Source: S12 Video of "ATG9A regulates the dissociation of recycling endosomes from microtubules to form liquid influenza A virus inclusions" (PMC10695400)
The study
The authors infect human lung epithelial cells (A549) with influenza A virus (PR8 strain) and ask how viral inclusions form. These are membraneless condensates that contain viral ribonucleoproteins and endosomes carrying the host protein Rab11a. They use siRNA to deplete host factors, including ATG9A, a protein known from autophagy.

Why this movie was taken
It is the ATG9A-depleted, infected condition in a live-imaging set that also has a non-targeting siRNA control and mock-infected cells. A549 cells stably expressing low levels of GFP-tagged wild-type Rab11a were treated with ATG9A siRNA for 48 h, then infected for 8 h (MOI 3). Magenta: GFP-Rab11a, marking recycling endosomes and used as a stand-in for viral inclusions. Green: microtubules, stained with 200 nM SiR-Tubulin dye. Single two-colour panel, spinning disk confocal, 2 s per frame for 10 min (301 frames); printed clock 00:00 to 10:00 (min:s). Scale bar 10 µm.

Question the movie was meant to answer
What shapes do the Rab11a-marked structures have, how do they move, and how are they positioned relative to microtubules over time?

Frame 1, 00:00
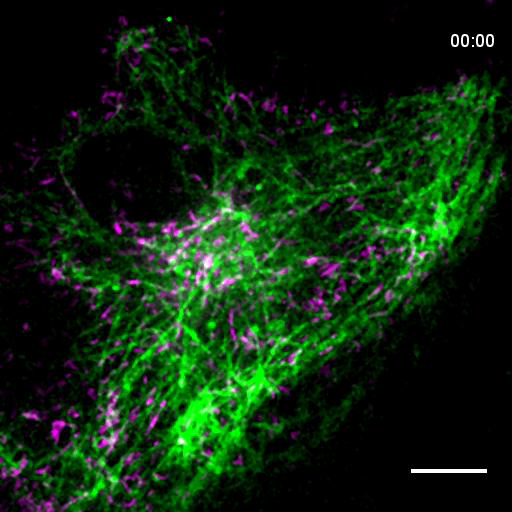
This is an influenza-infected lung epithelial cell 8 h after infection, in which the virus has co-opted the recycling-endosome system. Rab11a normally recruits motor adaptors that carry recycling vesicles along microtubules and hand them to actin motors near the surface. From other work, viral ribonucleoproteins leaving the nucleus bind active Rab11a through the polymerase subunit PB2, and these membranes gather with them into liquid-like inclusions, probably where genome segments meet. ATG9A is a lipid scramblase that cycles between Golgi and endosomes; its depletion tests whether it influences the form of these inclusions and their relation to microtubules.

Here the microtubules surround the unstained nucleus, fan through the cytoplasm and form dense bundles toward the cell edge. Rab11a membranes are concentrated beside the nucleus, probably around the recycling compartment, but also extend to the periphery. Many are elongated, up to about 2–3 µm, rather than large round droplets, and in the close-up several lie parallel to neighbouring microtubules. That suggests attachment or transport along tracks, although overlap in one frame cannot prove it, and motion could stretch some shapes. Ribonucleoproteins are unlabelled, so individual structures could be inclusions or ordinary endosomes. Attributing this state to ATG9A loss requires the control movies.

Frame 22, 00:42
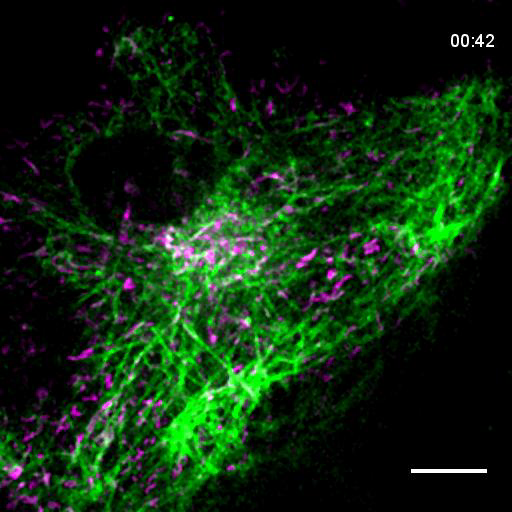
Rab11a membranes are being redistributed rapidly over a comparatively stable microtubule network, which fits motor-driven transport better than passive drift with the cell. Within seconds most of the peripheral Rab11a pattern is replaced, while the main microtubule bundles keep their course and only some filaments shift or bend. Kinesin and dynein typically move cargo at about 0.5–1 µm/s, so such turnover is plausible, though individual carriers cannot be followed reliably or given a direction here.

Around 14–20 s, Rab11a lines up in threads along microtubules below the perinuclear cluster and toward the lower cytoplasm. Some span well over 5 µm, so the earlier 2–3 µm limit was too short; these could be motor-pulled tubules or vesicles queued on one track. By 00:42 similar alignment marks other bundles, alongside compact bodies that overlap microtubules less clearly. The perinuclear pool persists despite internal rearrangement, suggesting that its gains and losses roughly balance.

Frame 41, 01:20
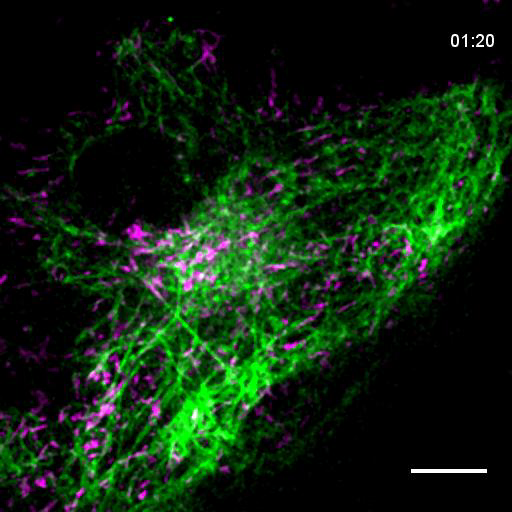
The Rab11a membranes keep exchanging without settling into large, rounded inclusions. Short rods, threads and compact bodies still coexist at 01:20, so over these 38 s there is no clear progressive fusion or coarsening.

One microtubule bundle running from below the perinuclear pool toward the lower cell edge serves as a landmark. It keeps its course while Rab11a gathers at its inner junction around 00:54–01:00, then largely leaves by 01:08. By 01:14–01:20, elongated Rab11a membranes lie along the inward continuation of the same route, nearer the nucleus, with their tip approaching the junction. Successive brief loading of a persistent track would explain this, probably through motor attachment and release, although movement out of the focal plane could also remove signal.

Beside the nucleus, Rab11a changes from a diffuse mesh to more distinct clumps. At the nuclear margin a curved membrane closes into a ring around 01:02 and becomes a compact body roughly 2 µm across, which then holds its place through 01:20. It could be a curled tubule that collapsed on itself, tethered endosomes or a clustered inclusion. The lower peripheral microtubules also rearrange, so the network is stable in its main routes rather than static.

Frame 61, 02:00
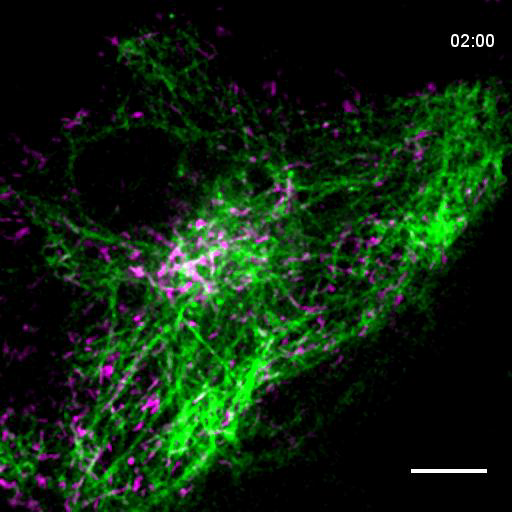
A Rab11a carrier runs outward along the landmark microtubule bundle, the first movement that can be followed from frame to frame. A rod on the bundle's inner continuation at 01:20 passes the junction at about 01:28 and is some 4–5 µm beyond it by 01:32–01:34, covering about 10 µm in 12 s. That speed, about 0.8 µm/s, and the course along one filament fit a kinesin carrying cargo away from the nucleus, although no motor is labelled. A small Rab11a body beside the junction stays put for roughly 20 s while the rod passes, so neighbouring carriers on the same route can be running or paused.

The Rab11a compartment beside the nucleus keeps remodelling without maturing into large, rounded inclusions. Separate clumps at 01:20 give way to elongated, branching membranes by about 01:40, and at 02:00 they form a mesh where microtubules are densest. This could be recycling tubules and vesicles converging around the microtubule-organising centre, perhaps held there by dynein, although influenza infection lowers the dynein bound to Rab11a membranes in other work (PMC6946661). Vesicles packed side by side would look similar, so fusion is not shown.

The clump at the nuclear margin stretches into rods and has lost its compact form by 02:00, so it was not a lastingly tethered body, as I had suggested it might be. Near the landmark bundle, a curved Rab11a thread, roughly 5–7 µm long, appears around 01:40 and is gone by 01:46.

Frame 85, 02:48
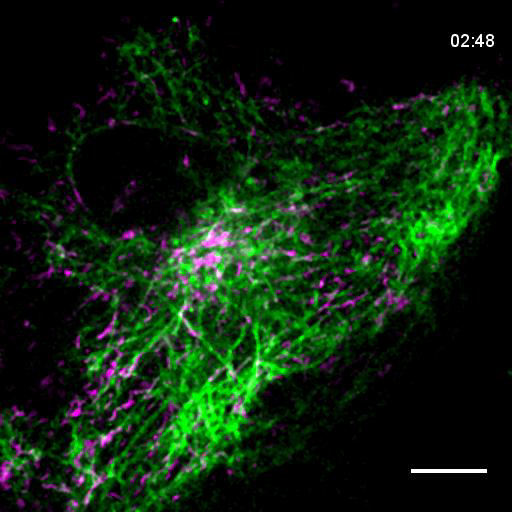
The same microtubule track is loaded with Rab11a membranes again and again, which strengthens the idea of intermittent attachment to a lasting route. On the landmark bundle, Rab11a sits at the inner junction at 02:08, largely clears by 02:24, spreads several micrometres along the inner half at 02:32, thins at 02:40, and is back as a short rod at 02:48. Because signal recurs on the filament itself, focus drift alone is a weaker explanation. Between 02:26 and 02:34 the loaded stretch grows outward from the junction, the same sense as the run at 01:20, though more slowly and without one carrier that stands out.

On neighbouring tracks, Rab11a forms a hooked thread at 02:24 and long, partly broken files at 02:40, more likely vesicle trains or pulled tubules than liquid droplets.

The perinuclear mesh loses its outlying clumps after 02:24–02:32, leaving two irregular patches about 3 µm across, nearer the nucleus. They could be tightly packed recycling endosomes or clustered inclusions; they have not rounded, so coalescence is not established.

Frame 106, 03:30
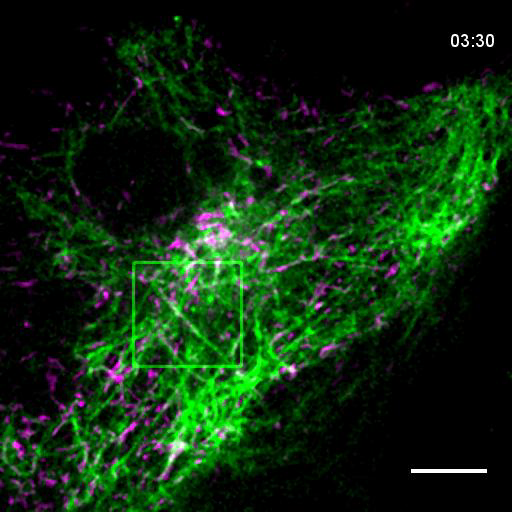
Rab11a membranes now load two crossing microtubule routes in turn, so the "inner junction" of the landmark bundle is at least partly a crossing where carriers could pause or switch tracks. Rab11a is concentrated there until 02:56, while other carriers sit near the bundle's outer end. The crossing has largely cleared by 03:02, and the inner half is reloaded by 03:16. At 03:24 Rab11a instead forms a long, partly broken thread on the crossing route from the perinuclear pool, leaving the landmark filament almost bare. Six seconds later, a thin thread several micrometres long lies along the landmark filament, inside the region the authors box. Its leading part crosses the junction between 03:26 and 03:30, so it is moving outward; it arrives along the bundle's own inner continuation, which argues against a switch from the crossing route. A motor-pulled tubule or a vesicle train would explain it.

Files of Rab11a also follow tracks fanning from the pool toward the far edge. The two perinuclear patches disperse into a mesh by 03:08, then regather closer to the nucleus as irregular clumps, so they were transient crowding rather than maturing droplets.

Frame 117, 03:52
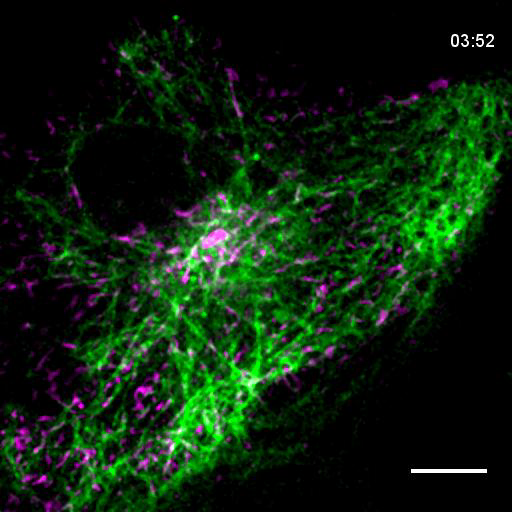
Rab11a carriers run outward along the landmark microtubule bundle again, the second clear run after the one at 01:20. The thread crosses the junction at about 03:30, occupies the outer half by 03:34–03:36, and by 03:38 Rab11a is concentrated where the bundle meets the dense peripheral microtubules. That is about 11 µm in 10 s, close to 1.1 µm/s, which fits kinesin. A second, fainter stretch follows from the junction outward at 03:44–03:50, at roughly 0.6 µm/s. Rab11a stays around the outer junction after the first run, so carriers may pause or switch tracks there. By 03:52 only short pieces remain on the bundle.

Beside the nucleus, the irregular clumps draw together from about 03:38 and by 03:48–03:52 form a smooth oval body, roughly 3 by 2 µm, at the microtubule hub. This qualifies my view that crowding there never compacts. It could be coalescing inclusions or endosomes packed by dynein, and its persistence will help tell. Elsewhere, threads, rods and a curled Rab11a membrane persist without general rounding.

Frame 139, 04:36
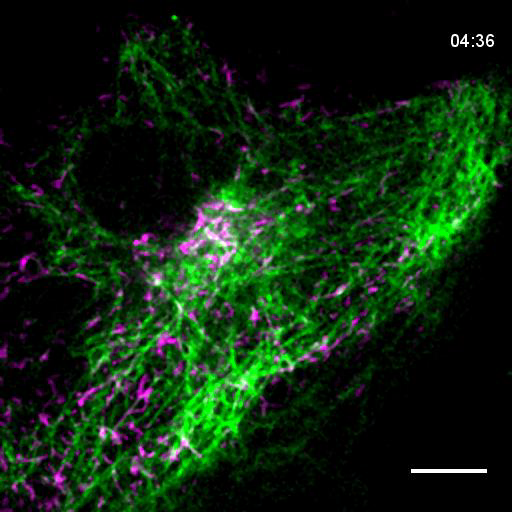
The perinuclear oval body proves short-lived and changes shape repeatedly, which argues against it being a maturing droplet. At 03:56 Rab11a there is drawn into a star with arms several micrometres long; by 04:00–04:04 it is compact again, and from about 04:08 it opens into several lobes. These become arched, branching membranes at 04:22 and an irregular mesh by 04:36. The pool meanwhile stays at the microtubule hub. Endosomes that crowd and loosen while motors pull along converging tracks would explain this better than lasting coalescence, though a liquid inclusion stretched by motors, or a change of focal plane, remains possible.

The landmark bundle keeps its course and is largely bare of long Rab11a threads. Rods line the route from the pool into the crossing at 04:22, but no long outward run like those at 01:20 and 03:30 follows. In the lower cytoplasm, Rab11a lies in parallel rods along microtubules, and by 04:36 includes branched forms and a thin thread, which fit tubules under motor tension or overlapping carriers. One small compact body there stays within about half a micrometre from about 03:58 to 04:36 while rods change around it, so not all Rab11a is in rapid exchange; it may be tethered or off the tracks.

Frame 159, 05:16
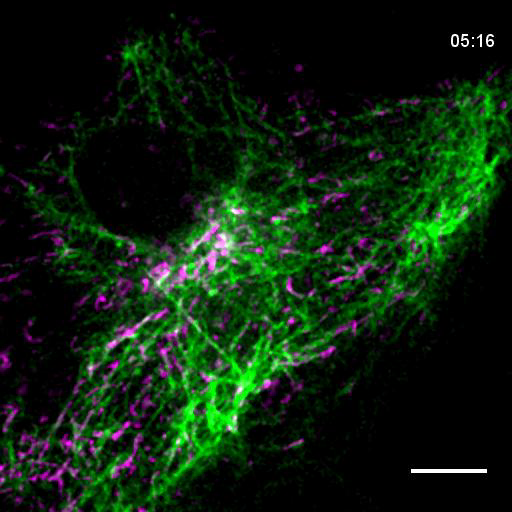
Rab11a membranes beside the nucleus spread from one crowded pool into a chain of smaller groups, again without maturing into a large droplet. The mesh persists at 04:42, then a dense elongated cluster forms at 04:56 where microtubules converge just above the inner end of the landmark bundle. It shrinks to a small bright spot by 05:02 and refills by 05:10. By 05:16 short rods and lobed bodies line the route between this site and the original hub. Dynein-held endosomes shifting between neighbouring convergence points would explain this, though exchange between them is not traced.

In the lower cytoplasm, scattered rods give way by 05:16 to a partly broken Rab11a file nearly 10 µm long, parallel to the microtubules, probably carriers queued on one track or a tubule under tension. The landmark bundle carries little until 05:14–05:16, when a short pale stretch of Rab11a appears along its inner half, so it remains in use while neighbouring tracks are busier. Small hooks and rings also appear, perhaps curled tubules or endosomes with unlabelled lumens.

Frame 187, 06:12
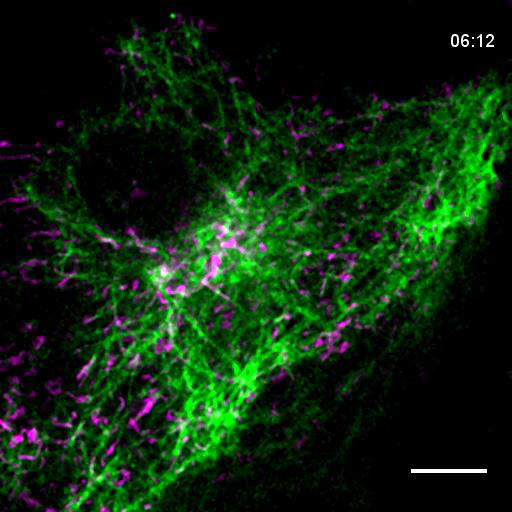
Rab11a moves from the convergence point onto the landmark bundle and then bends sharply off it, the clearest sign so far of cargo spanning two tracks. At 05:20–05:28 a thread extends outward along the bundle's inner half, stops about 3 µm past the crossing, and turns through a sharp angle onto a second filament that meets the bundle there; by 05:32–05:34 it has left the landmark. A tubule pulled by motors on both filaments would give such a corner, though two carriers meeting end to end would look alike. Another stretch spreads outward along the inner half at 05:38–05:46.

The convergence point itself keeps being refilled, which suggests the site is defined by the network rather than by a lasting condensate. Rab11a packs there into an irregular cluster about 4 µm across at 05:26, stretches into a line along a microtubule by 05:34 and loosens by 05:54. A smaller focus, where tubulin is also bright, appears at 06:02 and remains at 06:12. This could be a minus-end focus where endosomes gather, possibly the centrosome, but no marker identifies it.

The roughly 10 µm file in the lower cytoplasm breaks into rods by 05:26 and is gone by 05:34, which favours carriers sharing a track briefly or a short-lived tubule. Rab11a rods line a route descending from the focus at 06:02, ending near a small clump at 06:12, though outward delivery is not traced.

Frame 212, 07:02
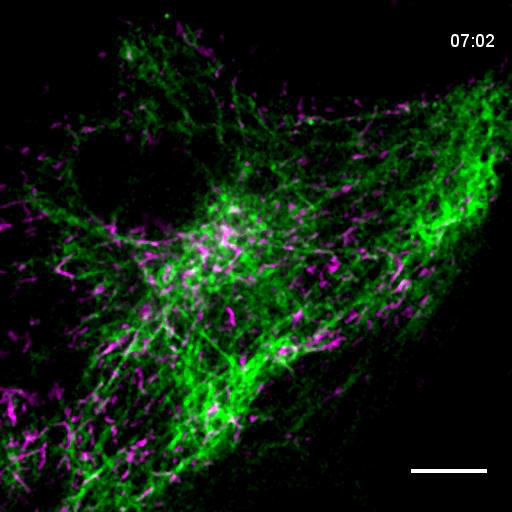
Rab11a crowding shifts from the focus at the inner end of the landmark bundle back to the hub beside the nucleus, so neither site holds a lasting condensate. Rab11a is still packed at the focus at 06:20, but has largely dispersed by 06:28. By 06:36 a branched cluster about 3–4 µm across lies at the nuclear hub; it spreads into arms along the nuclear margin by 06:46, is dense again at 06:54 and is an irregular mesh by 07:02. Endosomes gathering at several microtubule convergences would explain this, though movement between sites is not traced. The tubulin at the former focus stays bright until about 06:44, well after Rab11a has left, then fades by 07:02. Microtubule convergence there therefore does not by itself hold the cargo, and the fading weakens my suggestion that it was the centrosome, unless it left the focal plane.

As the focus empties, the landmark bundle is loaded along its inner half at 06:32–06:36, with a lobed Rab11a body at its side, and is then nearly bare. In the lower cytoplasm, Rab11a rods align with microtubules from 06:36, and by 07:02 a thin, partly broken thread nearly 10 µm long follows a filament descending from the former focus. This again fits queued carriers or a tubule under motor tension, and membranes still show no general rounding.

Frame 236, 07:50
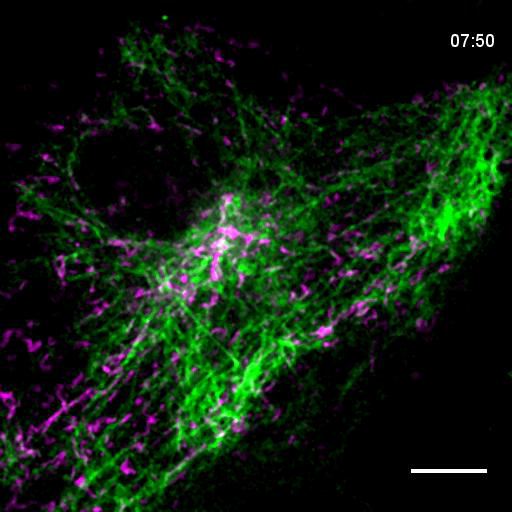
Rab11a membranes load the microtubules descending through the lower cytoplasm again, suggesting this fan of tracks is a recurrent transport route. Files around 10 µm long already follow the fan at 07:14. Rods then lie mainly along its upper part at 07:26, farther down by 07:42, and at 07:50 a thread about 8–9 µm long follows its outer stretch. Kinesin-driven outward movement would fit, but different carriers could occupy each position. On the landmark bundle, a pale Rab11a stretch moves outward from the inner end to about 2 µm past the crossing between 07:16 and 07:26, near 0.5 µm/s, and another appears at 07:42.

At that bundle's inner end, several microtubules radiate from a focus at 07:50 with some Rab11a. The radial pattern keeps a centrosome or another stable convergence point possible, but the tubulin there has not regained its brightness of 06:20, so this adds only weak support.

Beside the nucleus, the Rab11a mesh packs at 07:26, loosens by 07:34, then forms a branched chain roughly 10 µm long by 07:50. Gathered vesicles or tubules fit this elongated form better than a relaxing liquid droplet, although fusion is unresolved. A brief thread across the nuclear area at 07:34–07:42 probably passes over or under the nucleus.

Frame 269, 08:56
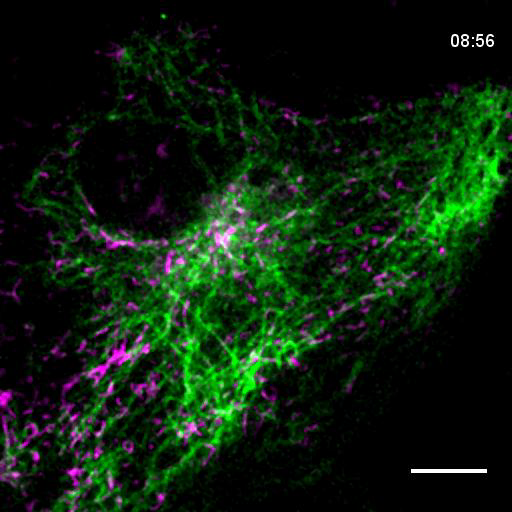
Rab11a membranes crowd onto the fan of microtubules descending through the lower cytoplasm, while the pool beside the nucleus thins. The outer thread first lengthens to roughly 15 µm at 07:52, then breaks at 07:54, and only rods are left by 08:00. A small mesh occupies the upper fan until 08:24, then Rab11a lines parallel filaments from the convergence focus at 08:34 and longer files at 08:44. By 08:56 it forms a dense, branched body about 8 µm long, still aligned with the tracks. Carriers jamming on neighbouring microtubules, or tubules held under motor tension, fit this better than a droplet, which would tend to round up; fusion is unresolved.

Beside these tracks, a Rab11a body about 1.5–2 µm across behaves differently. It is compact at 08:08, sprouts and loses lobes, becomes a short rod by 08:32–08:36 and breaks up by about 08:52, yet stays within roughly 1.5 µm for some 45 s. A tethered endosome cluster or a deformable inclusion off the main tracks would both fit.

At the hub, Rab11a packs at 08:00, then loosens into rods and a smaller bright patch. Export to the fan could contribute, but no transfer is traced. The landmark bundle is briefly loaded along its inner half at 08:24, then nearly bare. Rab11a also lines the lower nuclear margin by 08:56. Small rings in the lower cytoplasm suggest endosomes with unlabelled lumens or curled tubules.

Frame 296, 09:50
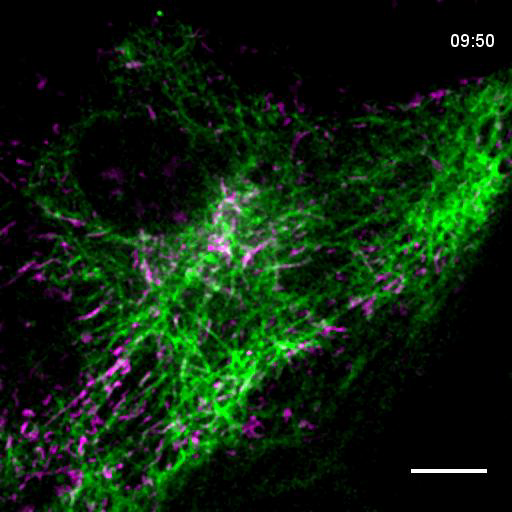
Rab11a carriers crowd onto the descending fan of microtubules and then spread out again, so the dense body at 08:56 was a traffic jam or a cluster of tubules rather than a settled condensate. It is still packed at 09:04, but by 09:14 it has separated into parallel files that follow the filaments. At 09:24–09:32 a smaller branched body forms on the same tracks, then breaks into rods and a compact spot by 09:40. By 09:50 a thin, nearly straight file about 12–13 µm long runs outward from a few rods. It passes through a rod that has held nearly the same place on that track since about 09:44, so at least part of the file is a row of carriers lined up on one microtubule rather than a single tubule drawn out at once. The repeated crowding suggests a local bottleneck in the network, though direction and fusion remain unresolved here.

Beside the nucleus, the Rab11a pool changes from clumps to a branched mesh without rounding, and the continuous line along the lower nuclear margin breaks up. Short Rab11a bodies also gather along the upper cell edge, probably peripheral endosomes.

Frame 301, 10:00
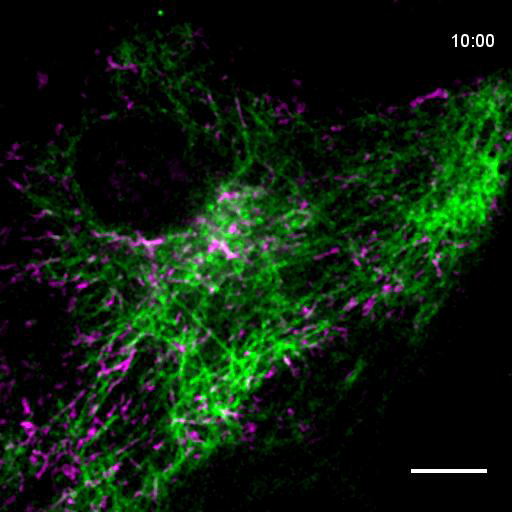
Rab11a membranes remain mobile and elongated to the end of the recording, aligning with microtubules without building a stable, rounded inclusion. On the descending fan, the ends of the 12–13 µm file have gone by 09:54 while the rod in its middle keeps its place. That favours separate carriers briefly lined up on one track, though a tubule cut on either side of an anchored piece is possible. Parallel files re-form by 09:56–09:58, and at 10:00 a small branched cluster sits on the upper part of the same tracks. Nearby, a curled membrane at 09:56 is compact 2 s later, perhaps a tubule released from tension.

Beside the nucleus, the branched pool resolves into thick rods and clumps, while Rab11a again lines the lower nuclear margin. Along the upper edge, short bodies form a thread at 09:54–09:56, gather at 09:58 and elongate again.

Across ten minutes, motors and the microtubule layout probably shaped these membranes more than liquid coalescence did. The infected control cell of the same set looks different, with rounder and slower Rab11a bodies and no pool at its microtubule centre, which fits an effect of ATG9A loss, but one cell per condition cannot prove it. Whether each structure carries viral ribonucleoproteins remains unknown.

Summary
In this infected, ATG9A-depleted cell, Rab11a membranes behave like cargo exchanged over a persistent microtubule network. The main microtubule routes endure from 00:00 to 10:00 while much of their Rab11a load changes within seconds. One landmark bundle is loaded and cleared throughout, and long runs on it go outward: about 10 µm in 12 s from 01:20, about 11 µm in 10 s from 03:28, and shorter ones near 05:20, 05:40 and 07:20. At 0.5–1.1 µm/s these fit kinesin, though motors are unlabelled. At 05:22–05:28 one thread bends from this bundle onto a second filament. Beside the nucleus, Rab11a stays concentrated but alternates between clumps, meshes and branches; its roundest state, an oval body at 03:48–03:52, is star-shaped at 03:56, compacts again and opens by 04:14. Crowding recurs at a second convergence point (05:26, 06:20) and on the fan of tracks in the lower cytoplasm (08:56–09:04). A minority of bodies hardly move for 40 s or more (03:58–04:36, 08:04–08:48). No large, rounded body persists.

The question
This movie answers most of it. Shapes: short rods, threads, lobed clusters and branched meshes, with fewer compact spots and rings; about a quarter of bodies are more than 2.5 times longer than wide. Motion: only about a third still have a neighbour within 0.5 µm after 10 s. Position: 55% of elongated bodies lie within 20° of the local microtubules, against 38% for microtubules 5 µm away, so alignment is real but not universal. Outward movement is clear on the landmark bundle; on the descending fan no consistent direction was found, and fusion is unresolved. The infected control cell has rounder, slower bodies (8% elongated; 64% with a neighbour within 0.5 µm after 10 s) and no pool at its microtubule centre. Both mock cells keep such a pool but have mainly small, compact bodies (10–11% elongated), whether or not ATG9A is depleted. The elongated form thus appears here only with infection and ATG9A depletion together, which suggests that losing ATG9A returns infected Rab11a membranes to microtubule traffic. This is one cell per condition, and without ribonucleoprotein labelling inclusions cannot be separated from ordinary endosomes.

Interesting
1. Threads of 12–15 µm form and break within seconds (07:52, 09:50–09:54). The 09:50 file runs through a rod that stays in place, so it is probably a row of carriers at least in part; the bent thread at 05:22–05:28 looks more like a pulled tubule. Alignment is clear; continuity is uncertain. Faster super-resolution imaging, photobleaching part of a thread, and correlative electron microscopy would distinguish them.

2. Long runs on the landmark bundle are mostly outward, yet Rab11a keeps crowding beside the nucleus and at convergence points (05:26, 06:20). In other A549 work, infection lowers dynein on Rab11a membranes and increases their arrest (PMC6946661), so dynein-driven gathering cannot be taken for granted. ATG9A loss might restore dynein binding, or the crowd might be fed from nearby compartments; this is a guess. Comparing run directions and Rab11a-bound dynein with and without ATG9A, with centrosome and ribonucleoprotein markers, would test it.

3. The far-edge microtubule bundles carry several times less Rab11a than the fan or the cytoplasm on their inner side, whereas the equally dense bundles at the lower edge carry about as much as the fan. Tubulin density alone therefore does not set the load. Motors may prefer certain tracks, or carriers may leave before the far edge. I am moderately sure, since strong tubulin signal may leak into the Rab11a channel. Staining for tubulin modifications and measuring carrier density per microtubule, with controls, would test it.

